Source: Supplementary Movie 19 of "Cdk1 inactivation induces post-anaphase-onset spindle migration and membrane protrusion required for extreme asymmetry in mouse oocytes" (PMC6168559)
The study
The authors film live mouse oocytes going through the first meiotic division, and use drugs and gene knockdown to ask how the cell-cycle kinase Cdk1, the spindle and actin relate to changes in the cell's shape and to its division.

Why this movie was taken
It belongs to a set in which the Cdk1 inhibitor flavopiridol (5 µM) was added early, about 2-3 h after germinal vesicle breakdown. One oocyte, without its surrounding follicle cells, is shown in a single panel. Greyscale is brightfield. As in the companion movies, green should be the spindle (SiR-Tubulin) and red the chromosomes (H2B-RFP); the full legend for this movie was not available. Fluorescence is a maximum projection of a 50 µm stack (3.5 µm steps). Frames are about 5 min apart; the printed clock (hh:mm) runs from 00:00 to 01:10. What time zero refers to is unsure. No scale is given.

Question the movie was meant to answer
After early Cdk1 inhibition, what happens over time to the spindle, the chromosomes and the outline of the oocyte?

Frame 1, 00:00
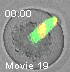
A mouse oocyte in meiosis I must halve its chromosomes while keeping nearly all its cytoplasm. It normally builds a spindle near its centre after nuclear envelope breakdown, and actin helps move that spindle to the cortex. High Cdk1-cyclin B activity sustains M phase. The APC/C then triggers cyclin B and securin destruction, so separase can part the homologues as Cdk1 activity falls, and one set leaves in a small polar body. Flavopiridol lowers Cdk1 activity early and artificially, though it also inhibits other kinases, including Cdk9. The experiment therefore asks whether losing Cdk1 activity is enough to drive shape change and division before the oocyte is normally ready.

Here the oocyte is still nearly round, with granular cytoplasm in its interior and a clearer periphery. Its long SiR-Tubulin-labelled spindle already reaches the cortex at one end, while the other lies near the cell centre. H2B-RFP marks two unequal chromosome groups: a large mass mid-spindle and a smaller one at the cortical pole, where the outline bulges slightly. This could be uneven or early segregation, or a metaphase-like plate with chromosomes stranded at one pole; projection cannot settle which. No furrow is evident, and with time zero uncertain, the drug may already be acting.

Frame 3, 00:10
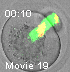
The oocyte is now pushing out a polar-body-like protrusion around the outer spindle pole. By 00:05 the cortical bulge holds that pole and most of the smaller H2B-RFP group, and by 00:10 it is a broad dome enclosing both. The main cell body shifts away from this side while the inner spindle end edges slightly outward, so the spindle moves toward the protrusion by roughly a tenth of the cell diameter relative to the oocyte. Falling Cdk1 activity probably lets actomyosin contract elsewhere while the cortex over the chromosomes yields. The granular cytoplasm also retreats from the division side, consistent with flow.

The spindle keeps the same length. Normal anaphase I spindles lengthen by about a quarter (PMC7341875), so the oocyte is protruding without that sign of anaphase. The small chromosome group rides outward with its pole while the large mass stays mid-spindle, with microtubules still behind it. The widening gap therefore favours chromosomes stranded at the pole over homologues parting. A boundary crosses the spindle at the protrusion's base, but it continues the oocyte's curve and the spindle is not pinched, so it is more likely the cell edge seen through the spindle than a furrow.

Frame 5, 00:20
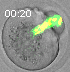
The oocyte keeps extruding its outer spindle pole, but its chromosomes are not parting into two clean sets. The large H2B-RFP mass first loosens and reaches toward the protrusion's base at 00:15. By 00:20 it stretches continuously from near the inner spindle end through the neck into the protrusion, while the original small group stays apart at the outer pole. The mass looks like an undivided plate dispersing both ways, with the small group polar all along.

Early Cdk1 loss probably caught kinetochore attachments still immature. Homologues may also remain joined, because either securin or cyclin B1-Cdk1 alone can hold separase in check in mouse oocytes (PMC12017502); H2B alone cannot show this. The spindle is now slightly shorter than at 00:10: its inner half narrows and its end moves outward, suggesting microtubule loss there as well as displacement. The protrusion grows, and small blebs ripple the cortex beside it, fitting contraction that is probably actomyosin-driven. Its base looks sharper, but a wide spindle and chromosomes still cross it, so division is incomplete.

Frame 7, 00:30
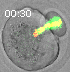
The oocyte is beginning to divide around chromosomes that have not cleared the division plane. The protrusion has become a broad cap with a cleft at both edges, so a furrow driven by actomyosin is probably starting at its base, although the spindle there is not yet pinched. Cortical blebbing spreads rather than fading. Several bumps ruffle the flank by the protrusion at 00:25, the opposite flank becomes scalloped, and both are still uneven at 00:30, so the cortex is probably contracting over a wide area beside the division site.

The inner half of the spindle keeps thinning. At its end, H2B-RFP chromatin gathers by 00:25 and begins to emerge from SiR-Tubulin by 00:30. The chromatin has spread inward while the spindle end has withdrawn outward, so these chromosomes have probably met the pole partly because their microtubules shortened or disassembled. In the protrusion, the advancing chromatin joins the original polar group. Chromatin now runs unbroken from the inner spindle end to the polar group, which suggests lagging or unseparated homologues, though projection could merge separate chromosomes. Cortical change is thus outpacing orderly segregation.

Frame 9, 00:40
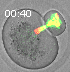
The oocyte has now nearly pinched off the polar body. At 00:35 the spindle remains broad at the neck. By 00:40 it narrows to a waist in line with a sharp cleft between two rounded outlines, confirming an ingressing furrow. A contractile actomyosin ring is probably squeezing the microtubules together, as in normal midbody formation, but a midbody cannot be identified here. The blebs disappear and the main cell's outline smooths, so its cortical distortion is easing.

Inside the polar body, the chromosomes spread into a bar across the outer pole by 00:35, then a wedge tapering toward the neck as the microtubules fan out. Chromatin thins just inside the neck at 00:35, and by 00:40 it is nearly broken at the waist, although it reaches close to it from both sides. On the oocyte side, the chromatin cap outside SiR-Tubulin grows and moves closer to the neck, fitting continued microtubule loss there. The spindle has shortened rather than elongated, so the chromosomes are not being cleared by anaphase-like pole separation. The closing furrow may instead be displacing them into either compartment, and any remaining strand could be trapped or cut.

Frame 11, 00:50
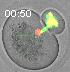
The oocyte is now clearing most of the remaining chromatin from the division plane, leaving a bridge that is mainly microtubules. H2B-RFP forms only a thin strand at the neck at 00:45. By 00:50 SiR-Tubulin dominates there, with a faint trace of possible chromatin, so a heavy trapped bridge is unlikely. The narrow microtubule bundle fits a forming midbody, probably compacted by the contractile ring, but abscission cannot be shown.

On the oocyte side, the inner end of the chromatin hardly moves while its neck-facing part withdraws and the mass rounds up, largely free of SiR-Tubulin. The trailing chromosomes have probably joined the inner group as it clustered and lost microtubules. In the polar body, chromosomes remain spread in a broad wedge among abundant microtubules. An untreated oocyte in this study (Supplementary Movie 3) ends its division with the same contrast, bare inner chromatin and a microtubule-rich polar body, so this asymmetry need not come from the drug. The polar-body chromatin covers about twice the area of the inner mass, but after that control's orderly anaphase the polar-body set also covers up to about 1.7 times the area. Projected area is therefore weak evidence of unequal segregation.

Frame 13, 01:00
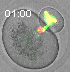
The oocyte is compacting the link between its two chromosome sets rather than pulling them farther apart. The microtubule bridge shortens as the inner H2B-RFP mass moves toward the cortex by about 6% of the cell diameter, while the main cell's far side barely moves. The narrowest stretch now shows almost only SiR-Tubulin, and the faint chromatin trace there has gone, leaving H2B-RFP on the bridge's oocyte side. This fits a tightening midbody as spindle microtubules shorten or bundle, but the bridge remains intact and abscission is not visible.

The polar body shifts along the oocyte surface and their outlines now overlap at the base. The open cleft has closed in this view, perhaps because the polar body rolled or the oocyte's cortex rounded back out as tension eased.

The inner chromatin stays compact. Faint SiR-Tubulin specks lie near it but also through the granular cytoplasm, so they are not clearly a new spindle. The polar-body chromosomes keep their broad wedge, although the microtubules around them are thinning slightly, and neither set shows clear decondensation.

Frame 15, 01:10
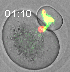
The oocyte has extruded a polar body but still ends the movie tethered to it. Visible abscission would not be expected yet: midbody microtubules persist in normal mouse oocytes until the metaphase II spindle has formed (PMC10654508), and the untreated oocyte of Supplementary Movie 3 is also still bridged an hour after anaphase begins. The bridge shortens a little further as the H2B-RFP on its oocyte side draws into the inner mass, which lies just beneath the cortex and hardly moves now. SiR-Tubulin still spans the narrowest point, probably as a compacted midbody.

The polar body keeps shifting along the oocyte surface, and the main cell's cortex now turns in sharply toward the bridge on one side. This suggests the polar body is pivoting on its tether, so the closed cleft at 01:00 need not have meant that tension had eased.

The polar-body chromosomes narrow into a longer arm while the microtubules around them continue to thin. The SiR-Tubulin specks persist in the granular cytoplasm without organizing around the compact inner chromatin, and neither a second spindle nor a nucleus is evident. Furrowing has thus outrun orderly segregation. Whether the two sets are unequal, or their homologues ever separated, cannot be told from H2B-RFP in projection.

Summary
A mouse oocyte normally divides asymmetrically in meiosis I: its spindle segregates homologues while actomyosin extrudes one set into a small polar body, and falling Cdk1 activity permits both. Here, after early flavopiridol, the oocyte runs through cortical division while its chromosomes are still disordered and its spindle shows no anaphase-like elongation. At 00:00 its spindle spans over half the cell diameter and touches the cortex, with most chromatin mid-spindle and a small group at the cortical pole. By 00:10 the cortex protrudes around that pole at unchanged spindle length. By 00:20 the main mass is dispersing both ways, with chromatin running through the neck, and the spindle has begun to shorten. Clefts flank the protrusion by 00:30, while the cortex beside it blebs, and a furrow pinches the spindle to a waist by 00:40. Chromatin is nearly broken at the waist by then and has largely left the bridge by 00:50, leaving mainly microtubules, probably a forming midbody. By 01:10 the bridge has shortened and compact inner chromatin lies just beneath the cortex, while the polar body keeps a broad chromatin wedge among microtubules that are slowly thinning. Abscission is not visible, as expected at this stage.

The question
The movie answers this partly. The spindle moves outward with the protrusion (00:00–00:20), shortens from about 00:20, narrows to a waist (00:40) and becomes a short bridge (00:50–01:10). The chromosomes disperse through the neck, then end as two groups (00:20–00:50). The outline goes from nearly round to bulging, then to a polar body still tethered to a rounded oocyte (00:00–00:40, 01:10). The study's untreated oocyte (Supplementary Movie 3) makes the comparison: its spindle lengthens, its chromosomes part into two clean sets within about 10 min, and protrusion follows. An oocyte given flavopiridol 4 h after nuclear envelope breakdown (Supplementary Movie 10) instead protrudes with an undivided plate and draws chromatin through the furrow, much as here. This is consistent with Cdk1 loss permitting spindle migration, protrusion and furrowing without normal anaphase. Homologues may still be joined, since securin alone can restrain separase (PMC12017502), but H2B-RFP cannot show this. The movie cannot prove cause: it shows one oocyte, does not define time zero or measure Cdk1, and flavopiridol inhibits other kinases. Nor is the outcome uniform in neighbouring movies, whose treatments I could not confirm. In Movie 18 a central spindle produces no polar body, and in Movie 20 the protrusion regresses.

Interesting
First, two apparent abnormalities at the end are weaker than they look. The polar body keeps dense SiR-Tubulin while the oocyte's chromatin becomes largely bare, and its chromatin covers about twice the area. The untreated oocyte shows the same microtubule contrast, and an area bias of up to about 1.7. I am confident of the comparison, though it rests on one control. Chromosome counts would test unequal segregation, and EB3 imaging would test how the two compartments regulate microtubules.

Second, the inner chromatin moves toward the cortex as the bridge shortens, mostly between 00:50 and 01:05. The bridge, or actin around it, may be pulling the chromosomes to a cortical position suited to meiosis II. I am moderately sure of the movement and unsure of the force. Laser-cutting the bridge, or acutely disrupting actin, would separate these.

Third, blebs appear beside the protrusion at 00:20, spread to the other flank by 00:25–00:30 and are gone by 00:40, just as the waist forms. The granular cytoplasm retreats from the division side between 00:00 and 00:20. Cortical contraction may briefly raise pressure and drive flow, though I am only fairly sure. Tracking granules and imaging myosin II, with and without its inhibition, would test it.

